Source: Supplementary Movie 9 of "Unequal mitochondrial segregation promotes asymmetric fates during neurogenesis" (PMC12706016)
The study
The authors film progenitors dividing in the chick embryonic spinal neuroepithelium, measure the mitochondria each daughter inherits, and follow daughter fate. A ligand-controlled tool (CatchFire) can tether mitochondria to a kinesin during mitosis.

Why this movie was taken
It illustrates one fate-assignment method, live tracking of two sisters followed by fixation and pRb immunostaining. Tissue is cultured en face at E2.25, electroporated with mb-GFP (membranes) and H2B-GFP (nuclei), both white, plus CatchFire components and mito-Cherry. Whether ligand was given here is unsure. Live single focal planes are at left, with printed time and depth in µm; stacks were taken every 3 min for 1 h, then every 10 min for 2 h. Panels appear progressively. Cyan and magenta dots mark sisters A and B, shown in separate rows once at different depths. The next column shows the same cells recovered after fixation; the last shows pRb (magenta), used to mark cycling progenitors. Asterisks: neighbours used to match live and fixed images. Scale bar length not stated.

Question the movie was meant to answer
Where does each sister go after division, can it be found again after fixation, and what is its pRb status?

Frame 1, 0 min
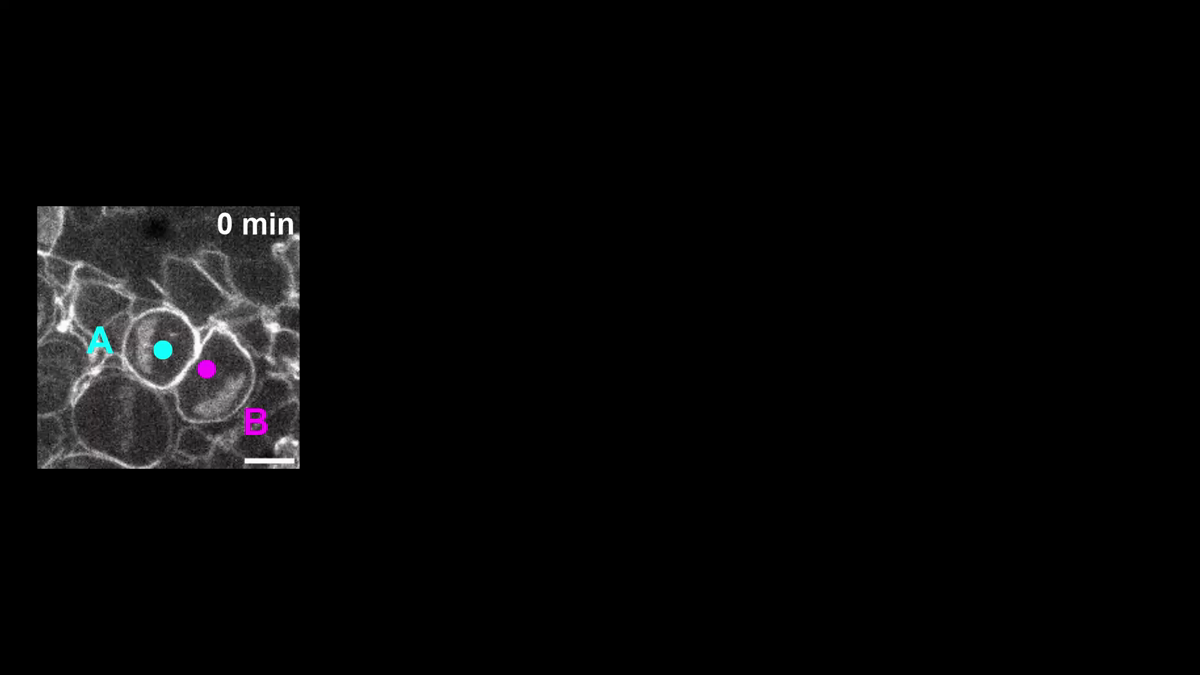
The chick spinal neuroepithelium is a pseudostratified sheet of elongated progenitors, each spanning from the apical surface at the ventricle to the basal side. In this tissue, nuclei travel with the cell cycle: progenitors round up and divide apically, then daughter nuclei move basally. A daughter that stays a progenitor re-enters the cycle and phosphorylates Rb as it passes the G1 restriction point, while a daughter that becomes a neuron exits the cycle and lacks pRb. The experiment follows two sisters from birth so that this later readout can be assigned to each. The wider study asks whether the share of mitochondria inherited at mitosis influences that choice, but mitochondria are not displayed here.

At time zero the mother has just divided. Sisters A and B press together as two rounded cells, with mb-GFP marking a membrane interface between them, and their H2B-GFP chromatin lies in compact bands toward opposite far sides, as in late anaphase or telophase. Both sisters sit in one en face plane, so the division was probably roughly parallel to the apical surface. The midbody cannot be resolved, so abscission is probably still to come. A large round neighbour holds a faint chromatin plate, consistent with metaphase, which supports this being the apical mitotic zone. Neither sister's fate can be read yet.

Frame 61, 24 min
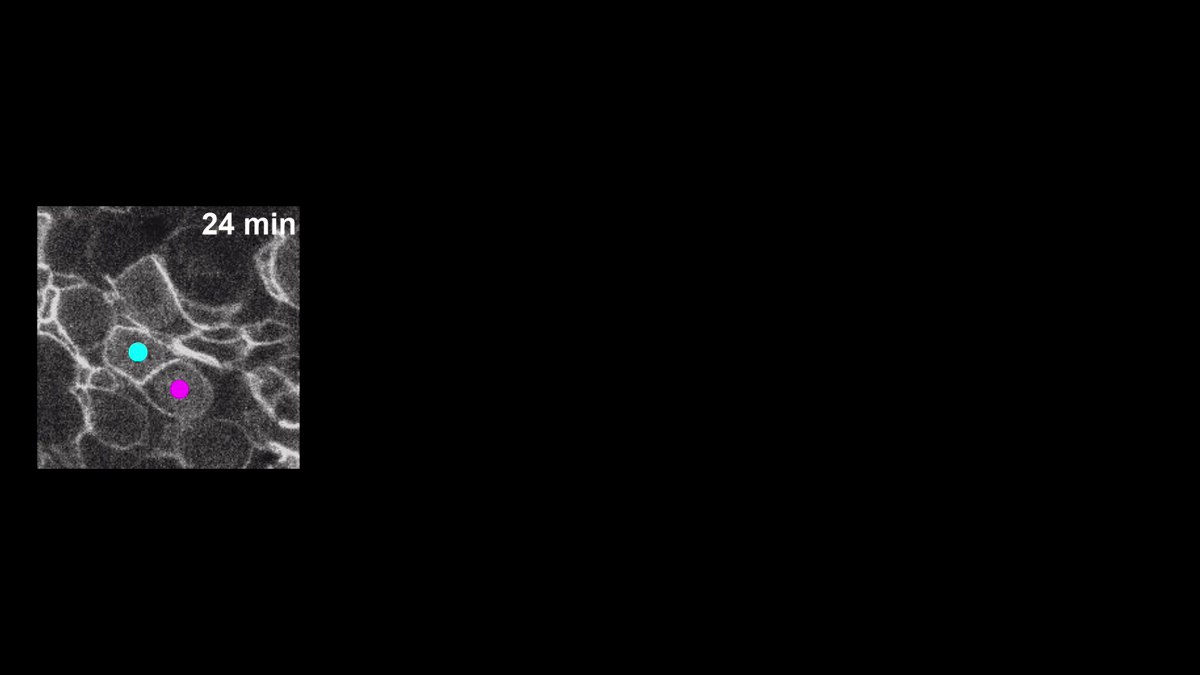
Sisters A and B leave mitosis and rebuild interphase nuclei. Their H2B-GFP bands have already loosened by 3 min, and from about 6 to 12 min each cell holds only a dim, diffuse nuclear signal, consistent with chromatin decondensing inside a re-forming envelope. The mitotic cortex also relaxes, probably as actomyosin tension falls and adhesion to neighbours recovers: A becomes polygonal by 6 min, its sides fitted against surrounding cells, while B stays rounder. In this plane the sisters' contact narrows to a corner at 6 to 12 min, then broadens into a shared side by 15 to 24 min, as if they part at the cleavage site and then re-adhere. This difference in shape could reflect local packing as easily as anything intrinsic to the sisters.

A's profile is already about a third smaller than at birth by 12 min and then holds, and B's is smaller too, probably because the cells are elongating along the apicobasal axis, though a shift in focal plane could contribute. They share one plane, so their nuclei have not visibly separated in depth. The metaphase-like neighbour's plate becomes a ring-like figure at 3 min, either a plate tilted toward face-on or the start of anaphase; the cell then leaves the plane, so no division can be claimed. Neither sister's fate is readable yet.

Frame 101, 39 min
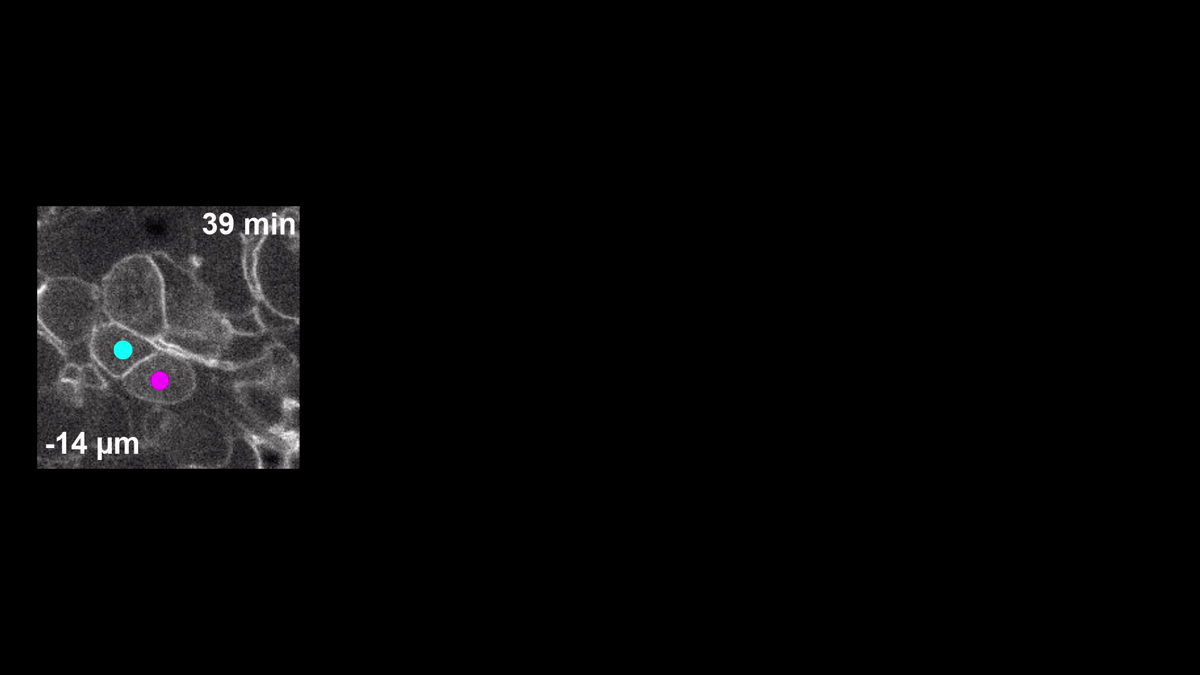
Sisters A and B stay side by side as interphase cells, and the movie does not yet show whether they have begun to move basally. At 39 min both are followed in one plane marked -14 µm, so they have not separated in depth. No depth is given for the earlier planes and the zero point is not stated, so a displacement cannot be calculated. At 30 to 36 min two neighbours in the sisters' own plane are in mitosis, so up to then the sisters had probably not clearly left the level where cells divide. Basal movement in G1 is what interkinetic nuclear migration predicts; in zebrafish retina, apical crowding explains much of the basal drift, although fluctuating forces of the size cytoskeletal transport could produce are also needed (PMC7538155).

The sisters keep their shared membrane throughout; A stays compact and angular, and B becomes more oval, probably through packing. Of the mitotic neighbours, one large round cell carries a faint metaphase-like plate whose angle changes between 30 and 33 min, as a turning spindle would cause, and a second holds bright, condensed chromatin at 33 to 36 min. The first cell's outline is gone at 39 min, but a new focal depth could explain that, so I would not call it a division. Staying paired does not reveal fate.

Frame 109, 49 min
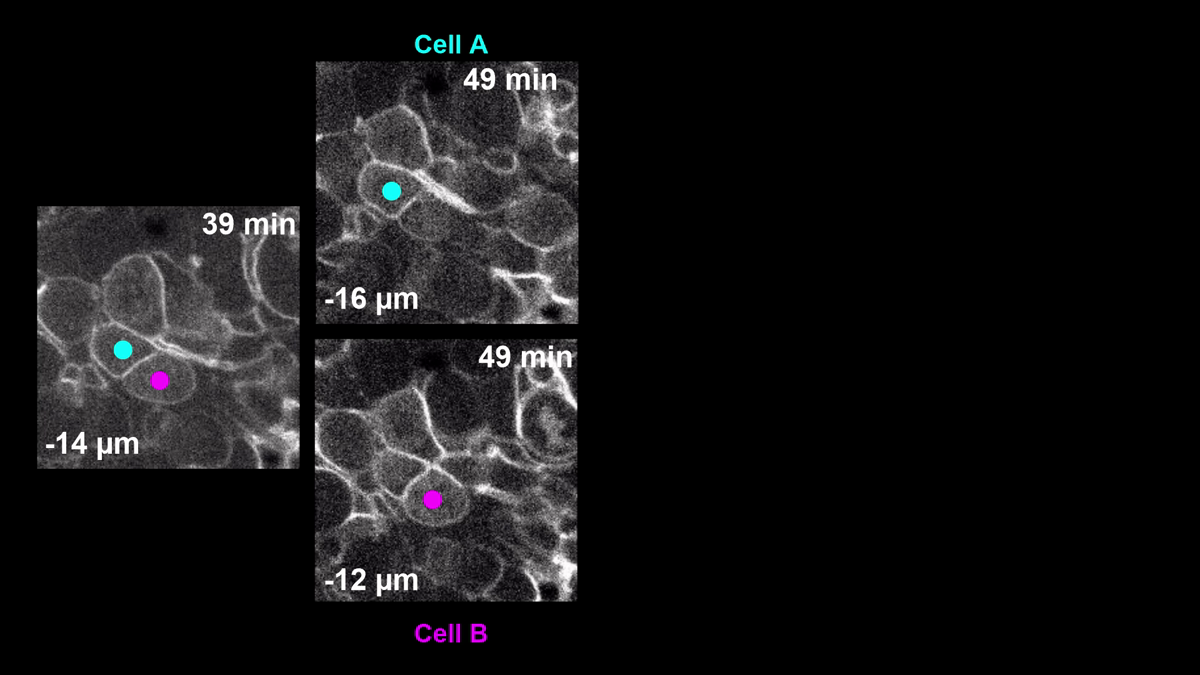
Sisters A and B begin to stagger along the apicobasal axis, so one focal plane no longer serves both: A is now followed at -16 µm and B at -12 µm. Each cell shows only a smaller profile of itself in its sister's plane, which supports a real offset. Still, 4 µm is probably less than a nuclear length, and they remain in contact. If more negative means more basal, A is slightly ahead. Crowding by neighbours could produce this as easily as an intrinsic difference, so it does not predict fate.

At B's level, a large round neighbour contains an irregular, condensed chromatin mass, consistent with prometaphase or metaphase. It lies where a cell with condensed chromatin was seen at 33 to 36 min and is probably the same one, still in mitosis. Unless the tissue is tilted or curved, dividing cells therefore still sit close to B's depth, and the sisters may have moved basally only a little.

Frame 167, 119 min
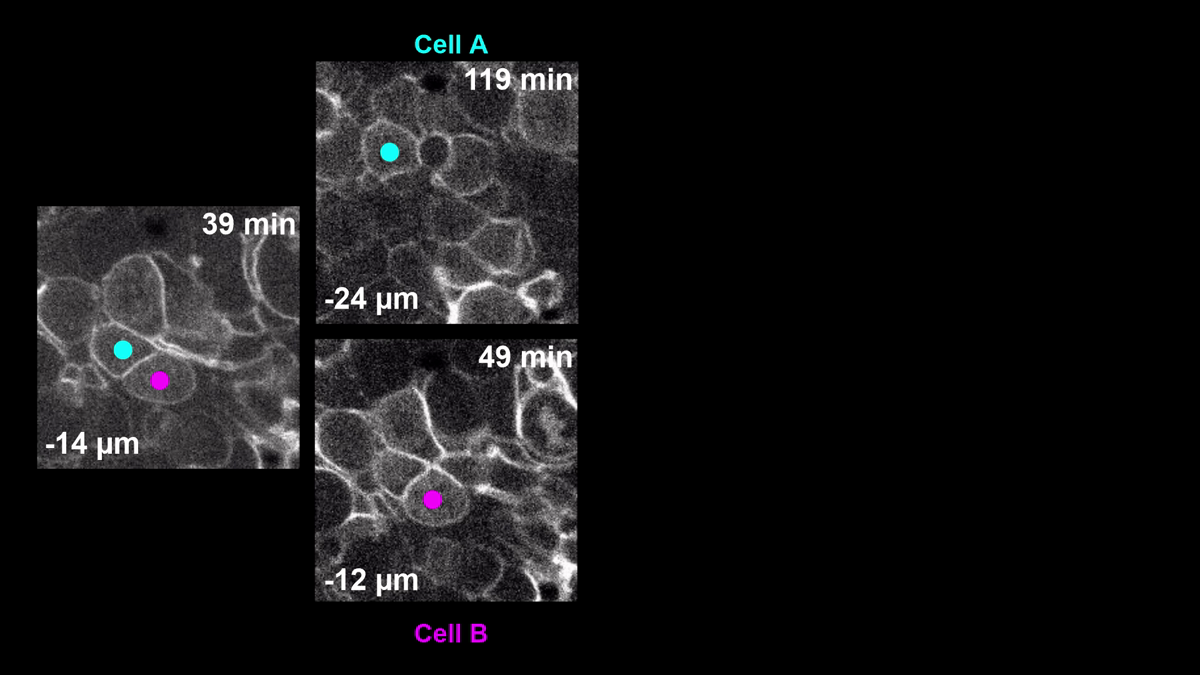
Cell A carries its soma further basally, if more negative depth means more basal. It is followed at -16 µm at 49 min, -21 µm at 79 min, -19 µm at 89 to 99 min, then -24 µm at 119 min. A depth difference needs only a stable reference, so a speed can now be estimated: about 8 µm in 70 min, roughly 0.1 µm/min. These are chosen viewing planes rather than measured nuclear centres, so the pause and apparent 2 µm reversal may be plane choice or tissue drift. Slow, uneven movement fits crowding-driven displacement, but does not exclude active transport.

A stays compact and polygonal, with no condensed chromatin, consistent with interphase, probably G1. Its cross-sectional neighbours change, as expected when a soma slides past differently placed cell bodies and processes. A dimmer profile presses on A's flank where B lay, clear at 59 min and again from 89 to 109 min; it is probably the deeper end of B, so the sisters seem to stay in contact. B's display remains at 49 min, so their separation in depth is not shown. Basal movement alone cannot distinguish a cycling progenitor from a future neuron.

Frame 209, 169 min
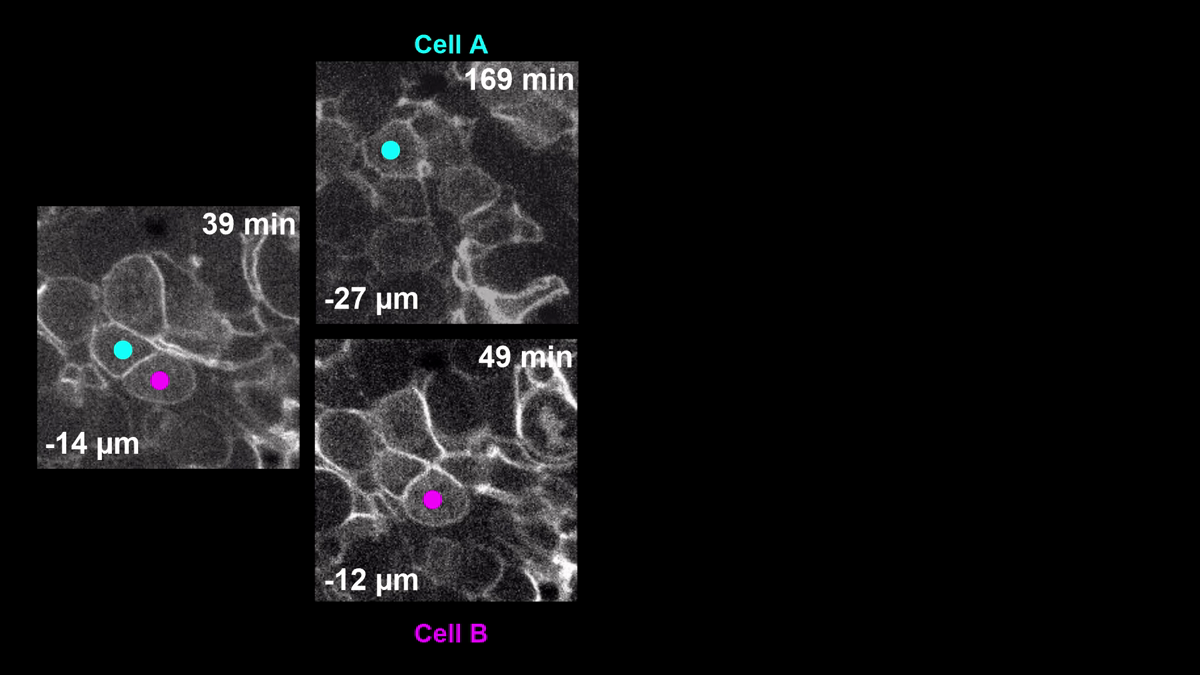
Cell A remains in interphase and its soma settles at a more basal level, if more negative depth means more basal. It is followed at -22 to -23 µm at 129 to 139 min, then at -27 to -28 µm from 149 to 169 min. The net shift since 119 min is only 3 µm, similar to the scatter between time points, so I would not read the 5 µm step as a burst or the later plateau as a stop. From 49 min, A's average is still about 0.09 µm/min.

A keeps a polygonal outline of similar size and diffuse H2B-GFP, with no sign of mitosis or nuclear fragmentation. A smooth, nucleus-bearing profile presses against it at 159 min, on the side where B lay, and is probably B. Small membrane-bound profiles beside A appear and disappear between planes; many are probably thin processes of neighbours whose nuclei lie at other levels. One differs: a small round profile touching A at 119 min is replaced at 129 to 139 min by a bright knot of membrane, which could be a collapsing process or debris from a dying neighbour. Chick spinal progenitors typically spend hours in G1, so A is probably still there, but a newborn neuron could look the same.

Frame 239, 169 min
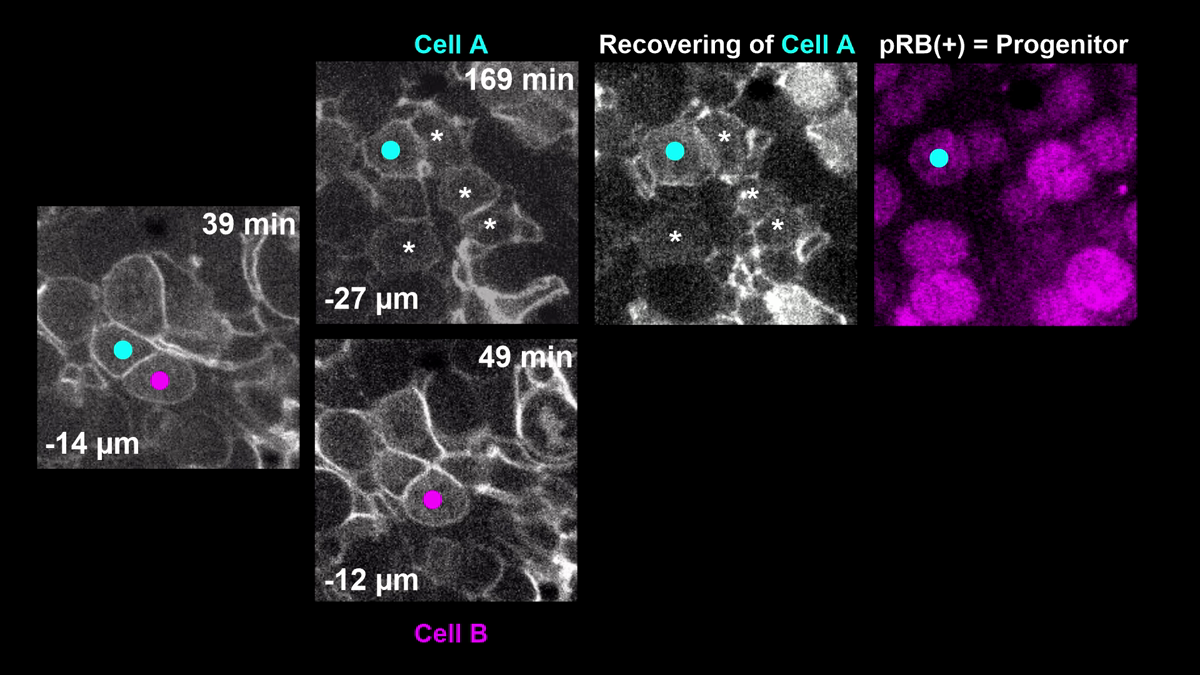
Cell A appears to have committed to another cell cycle. After fixation, its nucleus carries pRb signal several-fold above the dark gaps between nuclei, and the authors score it as pRb-positive, a progenitor. Cyclin-CDK activity has therefore probably phosphorylated Rb, releasing E2F to switch on S-phase genes. This weakens the newborn-neuron alternative I left open, and A may by now be past early G1.

A's stain is weaker than in several neighbours, perhaps because it has only recently passed the restriction point, though focal level or antibody penetration could also explain it. Since pRb is endogenous, cells without reporter stain too. In E3 chick spinal cord some early-G1 progenitors lack pRb, and a synchronous cohort reaches its full pRb-positive share only 4.5 to 6 h after mitosis (PMC12852696). If A was fixed soon after 169 min, its signal is therefore early. An alternative is that Rb stayed phosphorylated from birth: in cultured mammalian cells, a subset leaves mitosis with hyperphosphorylated Rb and heads straight for S phase (PMC7213986). Either route marks a cycling cell.

Identity rests on A's retained position beside four asterisked neighbours, whose arrangement survives fixation with modest distortion. The fixation delay is not given, so restriction-point timing cannot be calculated. B's fate remains unknown.

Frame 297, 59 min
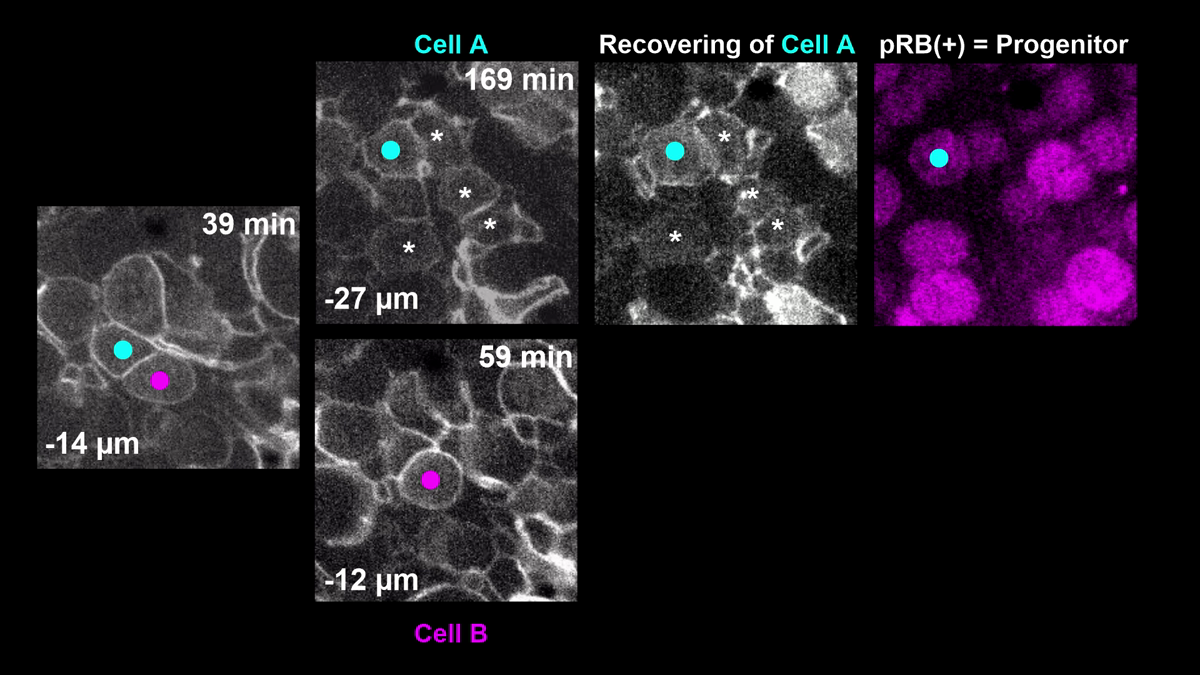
The movie returns to sister B, whose soma stays at about the same level from 49 to 59 min: it is followed at -12 µm at both times, and its outline changes from a pear shape to a nearly circular one. B is probably still in early G1. Its H2B-GFP is diffuse, so the rounding is not a return to mitosis; it more likely reflects changing pressure from neighbours, or a different level of the soma being sampled.

A's small profile beside B can no longer be picked out with confidence, which fits A's soma moving deeper. The sisters probably still touch, because A's own plane at 59 min, 5 µm deeper, shows a dimmer profile at B's position pressed against A. The neighbour with condensed chromatin at 49 min has no equivalent at 59 min, and a profile with diffuse signal lies near its former position. It may have divided in the 10 min gap, but no anaphase or daughter pair was captured. B's lag behind A does not indicate its fate, and its pRb status is still unknown.

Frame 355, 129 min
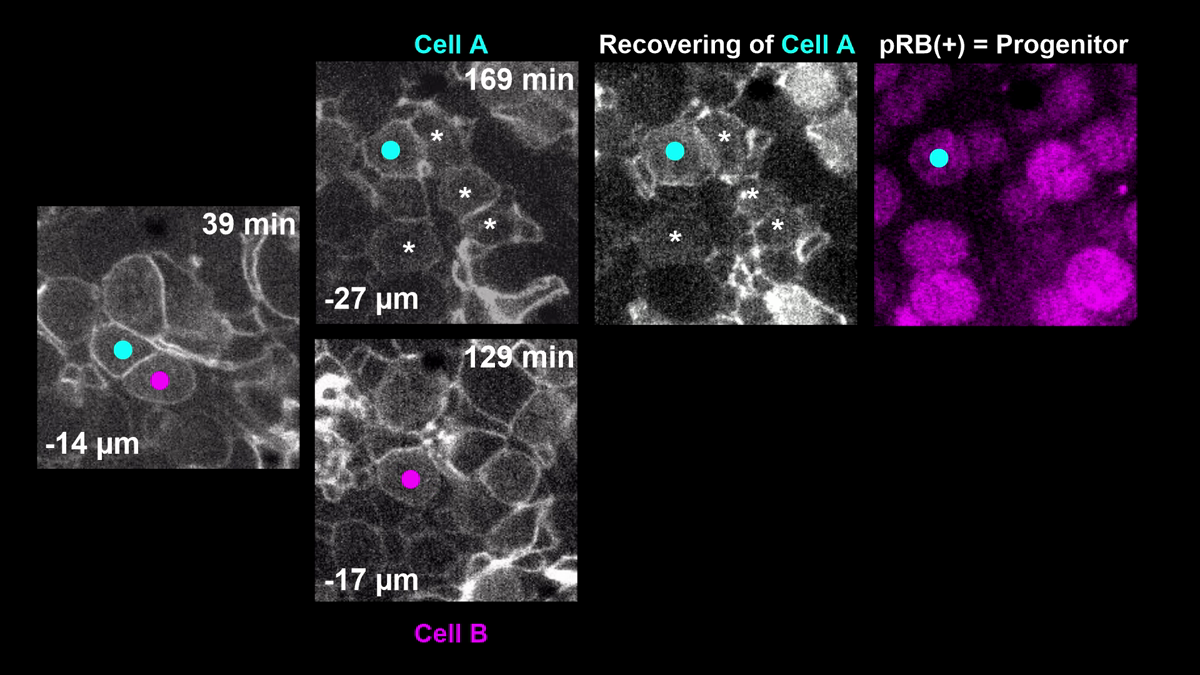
Sister B now moves its soma basally, if more negative depth means more basal. B is followed from -12 µm at 59 min to -15 µm by 79 min and -17 µm from 109 to 129 min, averaging about 0.07 µm/min. Between 49 and 129 min A covered 6 µm and B 5 µm, so their average rates are similar within plane-choice error. At matched times A is 3 to 7 µm deeper with no clear trend, and at 129 min the gap is 5 µm. B's lag therefore arose early and has persisted so far, as expected if the same crowding pushes both.

B goes from circular to more angular, then slightly flattened, probably as it fits between passing somata, and its H2B-GFP stays diffuse, consistent with G1. The cells beside it are less quiet. A large neighbour with an evenly filled nucleus at 69 to 79 min is rounded with clumped chromatin at 89 min, consistent with entering mitosis near B's own depth, though no anaphase is caught. At 119 min a small round body with condensed chromatin touches B, and at 129 min bright membrane vesicles lie there. A dying neighbour breaking up would explain this sequence, but a small section of a mitotic cell, then clustered processes, is not excluded. B's pRb status remains unknown.

